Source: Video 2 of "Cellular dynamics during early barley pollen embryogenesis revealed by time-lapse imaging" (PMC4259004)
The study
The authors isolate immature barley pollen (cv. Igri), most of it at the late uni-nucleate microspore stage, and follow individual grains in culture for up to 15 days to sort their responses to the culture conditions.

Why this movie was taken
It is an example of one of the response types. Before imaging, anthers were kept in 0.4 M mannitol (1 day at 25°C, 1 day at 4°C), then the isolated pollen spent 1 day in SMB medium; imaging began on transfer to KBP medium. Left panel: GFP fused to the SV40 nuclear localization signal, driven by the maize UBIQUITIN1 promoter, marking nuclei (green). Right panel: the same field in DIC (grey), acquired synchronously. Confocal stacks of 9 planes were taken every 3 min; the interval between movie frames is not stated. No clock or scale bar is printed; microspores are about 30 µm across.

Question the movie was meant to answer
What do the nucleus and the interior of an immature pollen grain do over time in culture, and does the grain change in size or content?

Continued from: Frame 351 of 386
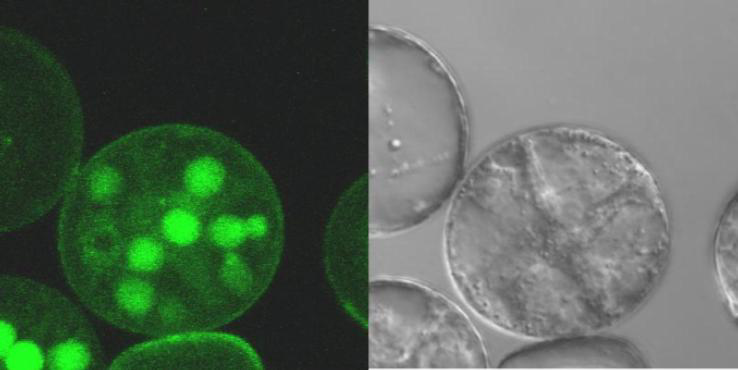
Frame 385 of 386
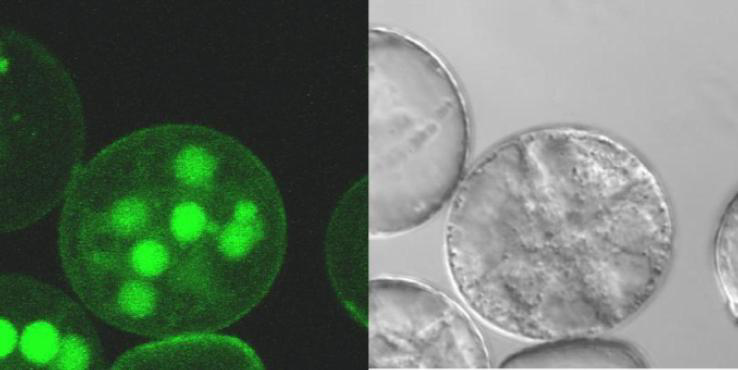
The central grain ends this interval repositioning its vegetative-lineage nuclei, with no clear new mitosis. The nucleus above the generative ring leaves the outer wall quickly and fades into inward haze, then reappears as one body that settles beside the ring and brightens. Migration through another focal plane, probably cytoskeleton-driven, fits better than division. Across the sheet, one small body swings round the persistent nucleus toward the central one; both small bodies retain GFP-NLS, so they remain candidate micronuclei.

The two dim bodies I called daughters of the last mitosis fade into haze, so that division's outcome is uncertain. Late on, a dim lobe shows behind the persistent nucleus and another briefly beside the upper one, so some dim nuclei are probably hidden rather than lost. Six large nuclei are clear besides the generative ring. The ring never divides visibly; its rim grows faint, but its dark sphere stays in the same place beside the nucleus that settled there.

In DIC, the sheet persists and a curved boundary briefly outlines a clear compartment, while granular cytoplasm fills much of the rest. Repeated nuclear division and probable partitioning fit early embryogenesis without appreciable enlargement over this interval, although completed cell walls are unproven.

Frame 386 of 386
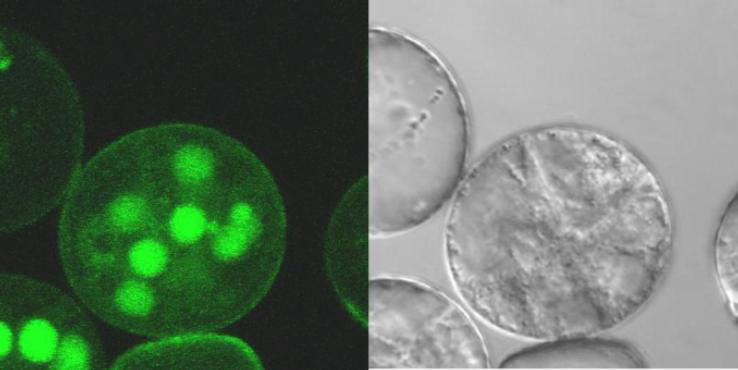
The central grain shows no new division or clear nuclear movement over this last step. Its six large nuclei hold their places and stay rounded with concentrated GFP-NLS, so their envelopes are still intact and importing. The two small bodies beside the persistent nucleus also keep their reporter, one of them close to the central nucleus, so they remain candidate micronuclei. The generative body is faint but still marked by its dark sphere and a weak rim, so it has lasted to the end without visibly dividing.

In DIC, the bands reaching inward from the wall look sharper, but inclusions in a neighbouring grain sharpen too, so a small focus shift explains this better than sudden wall growth.

The movie therefore ends with a living, multinucleate grain about a tenth wider than at the start, its once-dominant vacuole largely replaced by granular, probably subdivided cytoplasm. Repeated divisions, probably of the vegetative lineage, fit early pollen embryogenesis rather than pollen maturation, but neither complete cell walls nor emergence from the pollen wall is shown.

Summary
This immature barley pollen grain leaves the pollen path and behaves like an early embryo, dividing repeatedly inside its wall; the authors' supplement calls it Type I, embryogenic development. Frame numbers give order only, because the frame interval is unstated. At frame 1, one vacuole presses the cytoplasm and a large, probably vegetative nucleus to one side. A smaller nucleus, probably generative, lies close by. The large nucleus travels round the periphery by frame 40, probably on the cytoskeleton. Its GFP-NLS disperses from frame 77 and two daughters appear about ten frames later, as expected if mitosis opens the envelope and import later resumes. A fixed straight band, probably a partial wall, follows from about frame 100. A second round gives four nuclei by frames 175–193, and a second sheet forms across the band at about 168–176. Further divisions follow from about frame 245, while granular, probably subdivided cytoplasm replaces the large vacuole. At frame 386 at least six large nuclei are importing reporter. The generative body never visibly divides and is still faintly marked by its dark sphere.

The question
The movie answers this partly. The nucleus clearly multiplies: one presumed vegetative nucleus gives two (frame 127), four (193, 239) and at least six (386), with dispersing reporter marking probable mitoses (77, 159–166, 245, 304–307). The interior changes clearly from one vacuole (1) to granular contents crossed by bands that stay in place (127, 193, 310, 386). Size changes modestly. The grain becomes about a tenth wider, 11% by its GFP rim and 9% in DIC. This is roughly a third more volume if it swells evenly, although focus or flattening may contribute. The movie does not show spindles, finished cell walls, the origin of the small nucleus, the exact final nuclear number, or emergence from the pollen wall.

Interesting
First, the presumed generative nucleus curls round a GFP-free sphere (127), then between frames 169 and 170 its reporter suddenly fills the whole body around the sphere and never gathers again. Its envelope may have opened inside its own cell, as the second vegetative round was under way, without a completed division. I am confident of the sudden spread, but only moderately of the identity and cause. Generative-cell chromatin markers plus membrane and tonoplast dyes would test this.

Second, mitotic timing seems to follow lineage rather than compartment. Two nuclei on opposite sides of the sheet disperse at about 245, the other two at 304 and 307, while same-side neighbours are about 60 frames apart. Each near-synchronous pair probably comes from one earlier mitosis. The timing is likely; the parentage is less certain, because nuclei overlap. A photoconvertible histone to follow sisters, with a wall stain, would help.

Third, the lower neighbour keeps two unequal nuclei and one vacuole, swells by about a quarter, then bursts between frames 239 and 240. A companion movie of the same field shows its contents spilling out and the remainder shrinking. Swelling without division or partitioning may leave a grain unable to withstand water uptake, as suggested for rapeseed microspores lacking an inner protective layer [PMC6382338]. I am confident of the burst; the cause is a guess from one grain. Tracking whole grains with a viability dye across media of different osmolarity would test it.

